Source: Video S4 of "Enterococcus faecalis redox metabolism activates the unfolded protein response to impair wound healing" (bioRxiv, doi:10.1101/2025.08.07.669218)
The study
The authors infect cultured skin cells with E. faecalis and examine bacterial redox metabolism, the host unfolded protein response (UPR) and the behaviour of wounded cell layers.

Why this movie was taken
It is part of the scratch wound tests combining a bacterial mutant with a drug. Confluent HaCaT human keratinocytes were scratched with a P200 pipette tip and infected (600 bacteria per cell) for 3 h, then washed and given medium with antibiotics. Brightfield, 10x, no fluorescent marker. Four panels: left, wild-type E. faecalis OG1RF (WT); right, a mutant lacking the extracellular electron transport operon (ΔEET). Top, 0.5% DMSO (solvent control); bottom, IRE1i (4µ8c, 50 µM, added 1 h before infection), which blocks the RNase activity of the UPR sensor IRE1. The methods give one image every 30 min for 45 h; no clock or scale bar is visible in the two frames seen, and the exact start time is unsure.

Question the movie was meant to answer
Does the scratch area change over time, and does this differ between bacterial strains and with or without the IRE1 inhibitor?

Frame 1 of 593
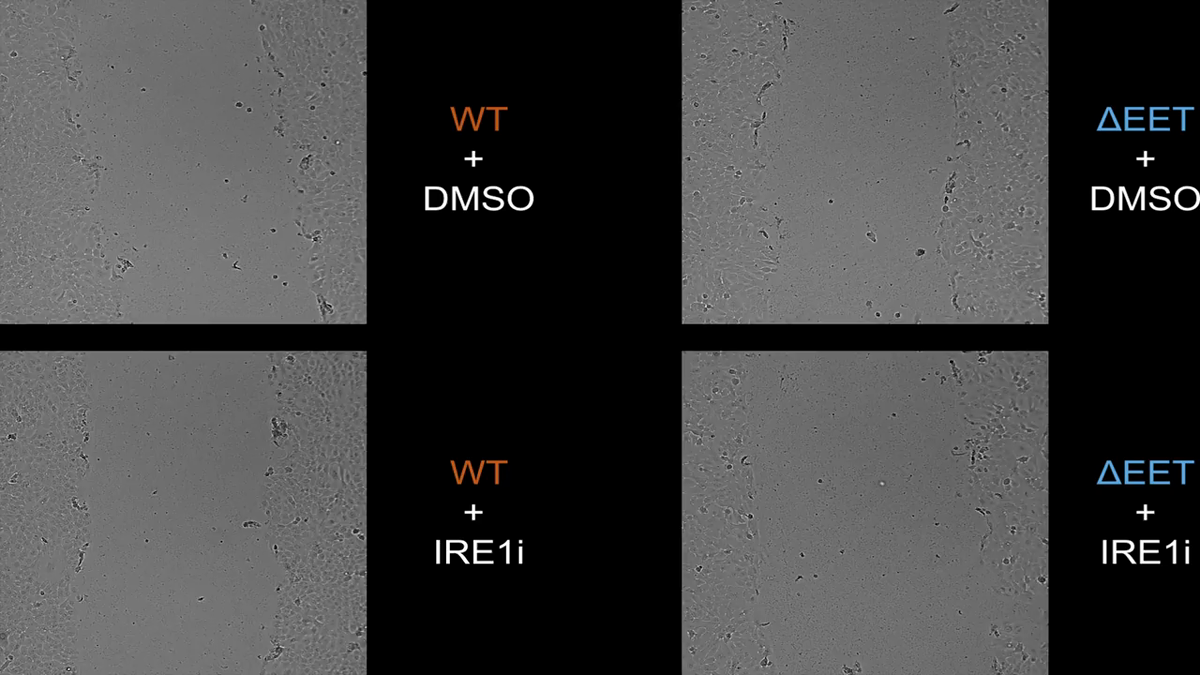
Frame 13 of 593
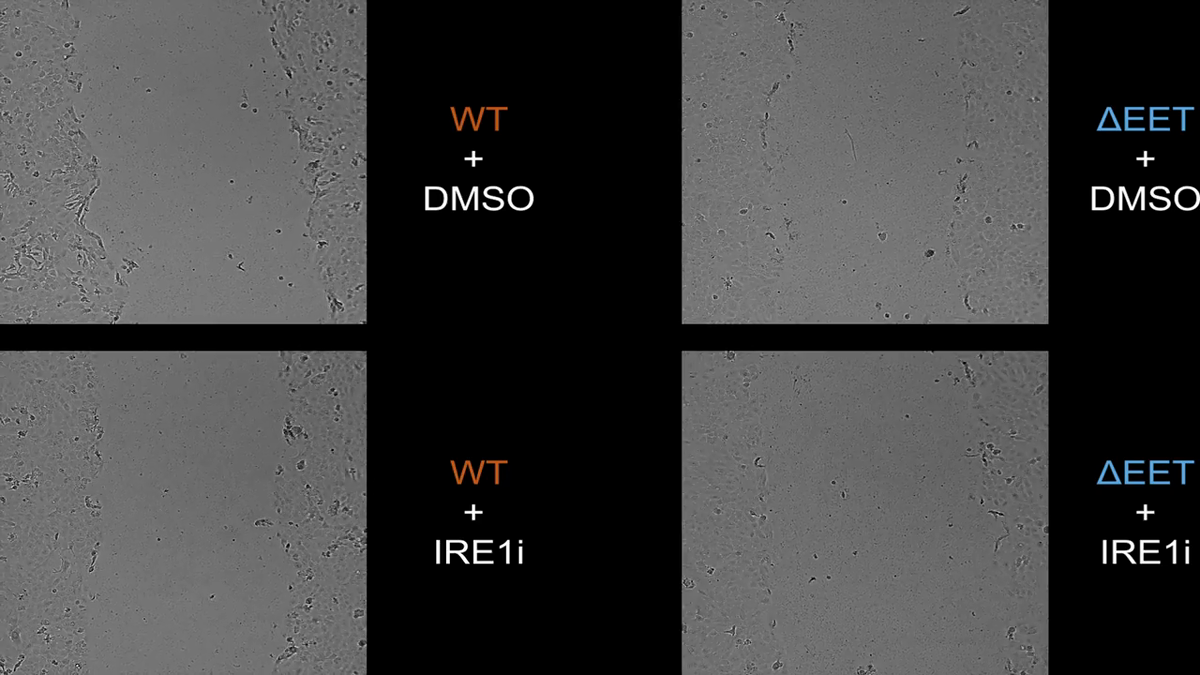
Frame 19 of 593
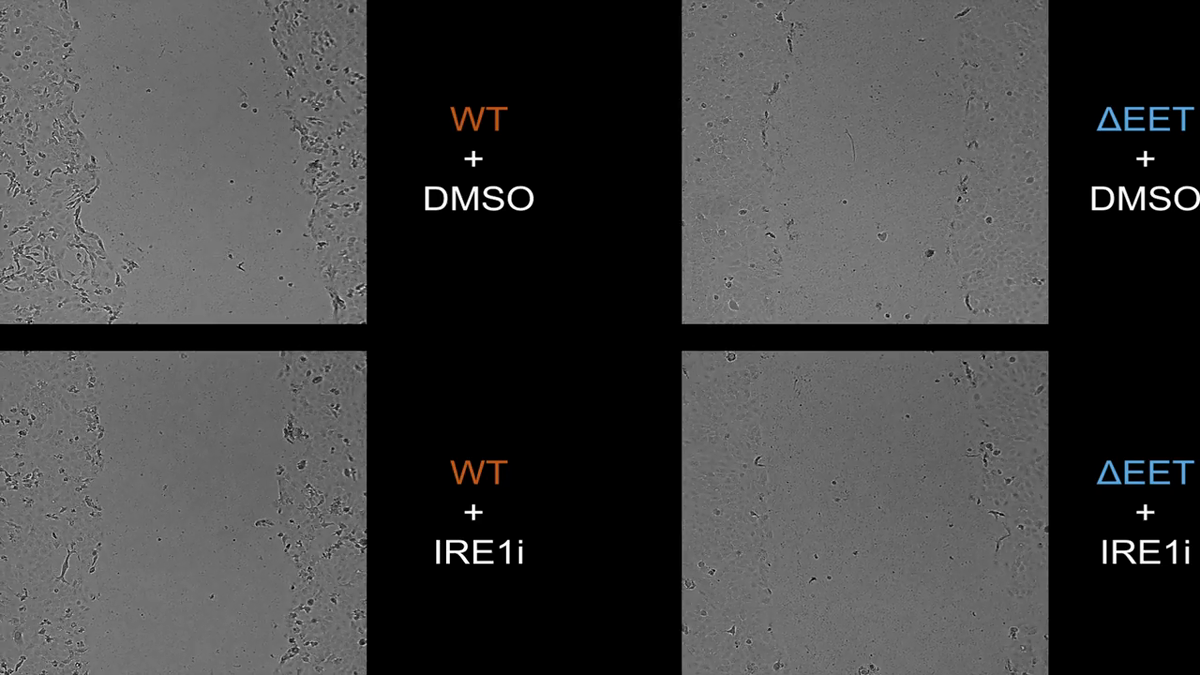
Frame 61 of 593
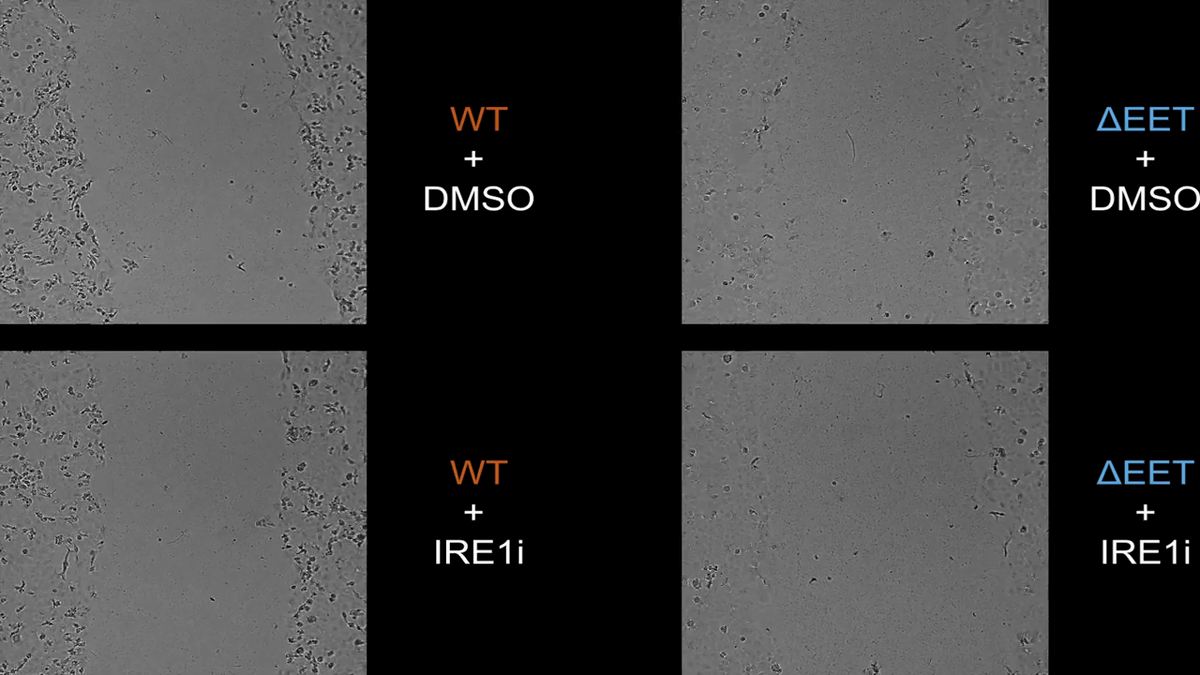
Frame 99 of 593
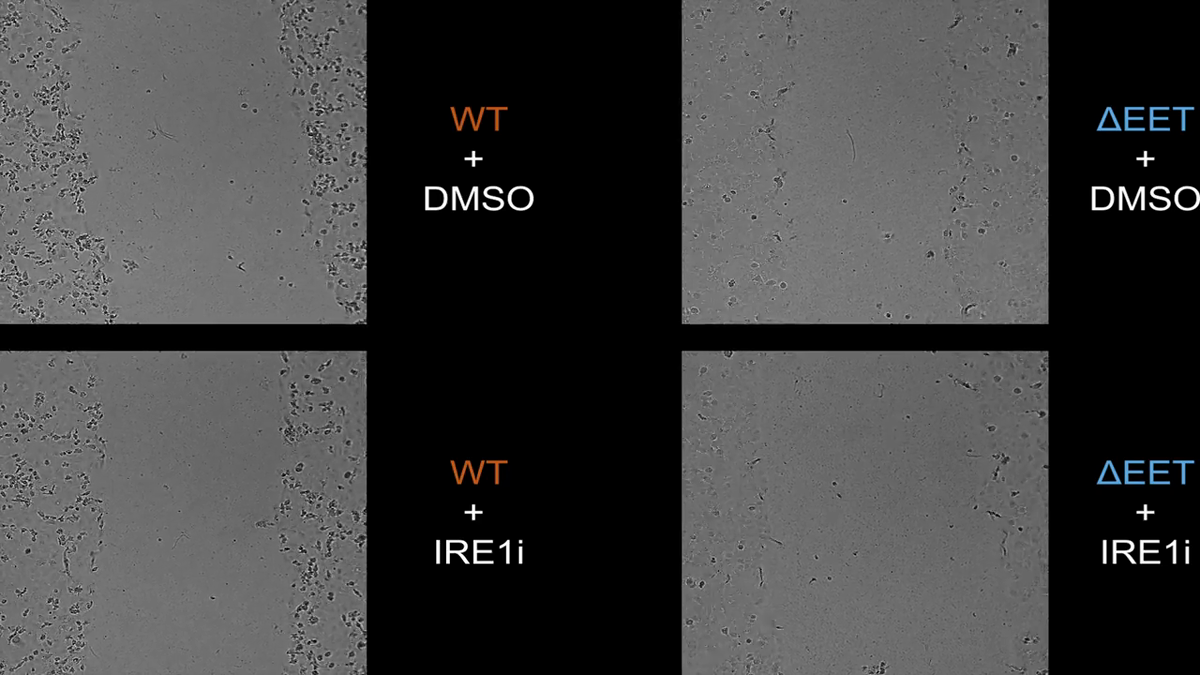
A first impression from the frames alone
IRE1 inhibition appears to cost ΔEET-exposed keratinocytes more migration than uninfected ones. In the frames ΔEET + DMSO loses about 70% of its gap and ΔEET + IRE1i only 15-20%, although both sheets look packed and attached. The companion values already noted are about 54% (DMSO) and 37% (IRE1i) for uninfected cells. ΔEET infection therefore sits above uninfected cells without inhibitor and below them with it, a crossover that plain 4µ8c toxicity would not predict. Inference: bacteria lacking EET may give a mild pro-migratory stimulus (for example through innate sensing) that depends on IRE1 RNase output, or exposed cells may need IRE1 to cope with residual stress. Single fields, a wider starting gap in ΔEET + IRE1i and comparison across movies are serious limits.

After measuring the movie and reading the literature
IRE1 blocker slows mutant-exposed and uninfected skin cells alike
In one filmed field per condition, an IRE1-blocking drug seems to slow skin cells exposed to a bacterial mutant more than uninfected cells, but the authors' four-replicate curves show similar slowing in both, so the apparent extra cost is most likely field-to-field variation.

The decisive test, a strain-by-drug interaction on the raw replicates, could not be run; plotted means had to stand in for it.

Keratinocyte sheets exposed to E. faecalis lacking the electron transport operon stay attached and close a scratch, whereas wild-type infection makes the fronts retract. The first reader noticed that the IRE1 blocker 4µ8c seemed to cost these ΔEET-exposed sheets more than uninfected ones, and suggested an IRE1-dependent push from the mutant or a greater need for IRE1.

The difference is real in the filmed fields, one per condition. Both-front tracing gave 63-66% closure for ΔEET with DMSO and 17-19% with drug, against 57-59% and 33% for uninfected cells. The same tracing detects the wild-type retraction. The wider starting scratch is only part of it: fronts advanced about 50 and 18 px (ΔEET), 44 and 30 px (uninfected). After 11.5 hours undrugged fronts moved equally (40-42 and 39-40 px); drugged fronts moved 20-21 and 24 px, still leaning the reader's way.

The biological reading is not supported by the replicates. Read from the paper's four-replicate curves, 27-hour closure is 56% and 26% for ΔEET, 54% and 28-29% for uninfected. The drug costs 30 and 25 points. The 5-point interaction has a standard error near 11 and an interval of roughly plus or minus 29, so a 20-point effect is not excluded. Fractional slowing after 12 hours is 41% and 44%. The published version says these sets can be compared directly, and the wild-type panels of the two movies are the same footage. A pro-migratory action of the mutant is contradicted in the only other movie with ΔEET cells: in S3, as in Figure 3E, they retract first and end behind uninfected cells, although they then move at least as fast.

The simplest account is that 4µ8c slows both kinds of sheet by a similar fraction, and that the filmed fields lie on opposite sides of their means: ΔEET 8 points above, ΔEET plus drug 8 below, uninfected plus drug 4-5 above. That is inference. Stills in S3H and S2B, estimated by eye, show a small lean in the same direction as the reader's claim. Whether the shared slowing reflects lost XBP1 splicing or an off-target effect at 50 µM was not tested. The authors already report that ΔEET-exposed cells respond to the drug as uninfected cells do; nothing firm is left as new.

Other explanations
1. ΔEET gives a pro-migratory, IRE1-dependent stimulus (about 3%). For: ΔEET slightly above uninfected in the filmed field; larger late gain after the early stall (Fig 3F versus 2G, 50 versus 40 points; S3). Against: 27 h means equal (56 versus 54%); below uninfected in Fig 3E (about 74 versus 99%) and in S3. The late gain is more simply a rebound (inference).

2. Residual infection stress raises the need for IRE1 (about 12%). For: ΔEET fronts stall or retract early; filmed ΔEET+drug field makes no early gain; 24 h cytotoxicity median above uninfected, not significant (Fig S3E); point estimates lean this way. Against: cost at 12 hpi is 9.6 versus 7.8 points and later fractional slowing 41 versus 44%.

3. Wider starting gap distorts percentages: contributes, not sufficient; px advance still differs and uninfected+IRE1i also starts wide.

4. Generic 4µ8c toxicity or off-target action: fits the shared slowing, not separable from on-target action here; does not by itself give an extra cost.

5. Segmentation or compression artefact: affects early ΔEET+IRE1i widths; end widths are clear by eye. About 5% as main cause.

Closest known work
Nearest, opened: PMC12810646, the published version. Same conditions and curves; states the uninfected and ΔEET drug sets are directly comparable, shading 1 SD, and that IRE1 inhibition impairs migration even in uninfected cells. Left as new: only an interaction test, which gives no support for an extra cost.

PMC4633615 (opened): L. rhamnosus GG lysate speeds keratinocyte scratch closure; other species, no IRE1.

PMC8614852 (opened): heat-killed E. faecalis KH2 speeds mouse re-epithelialisation; no EET mutant, no IRE1.

PMC10028334 (opened): XBP1s gene transfer speeds mouse wound closure; gain of function, no infection.

PMC7343987 (abstract only): Toxoplasma raises host-cell migration through IRE1 and filamin A; different pathogen, non-RNase role.

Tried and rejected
First tracer followed bacterial speckle in the early ΔEET+IRE1i gap; replaced. S3 uninfected widths after closure (negative values) are tracer failures and not used. Starting width alone: rejected as sufficient. Mismatch of experiments between S2 and S4: unlikely, given shared WT footage and the published legend. S5 uninfected in plain medium closed about 68% by a simpler, unchecked segmentation, against 57-59% in S2 and full closure in S3: uninfected fields vary between experiments, but S3 and S5 lack DMSO, so this is context only.

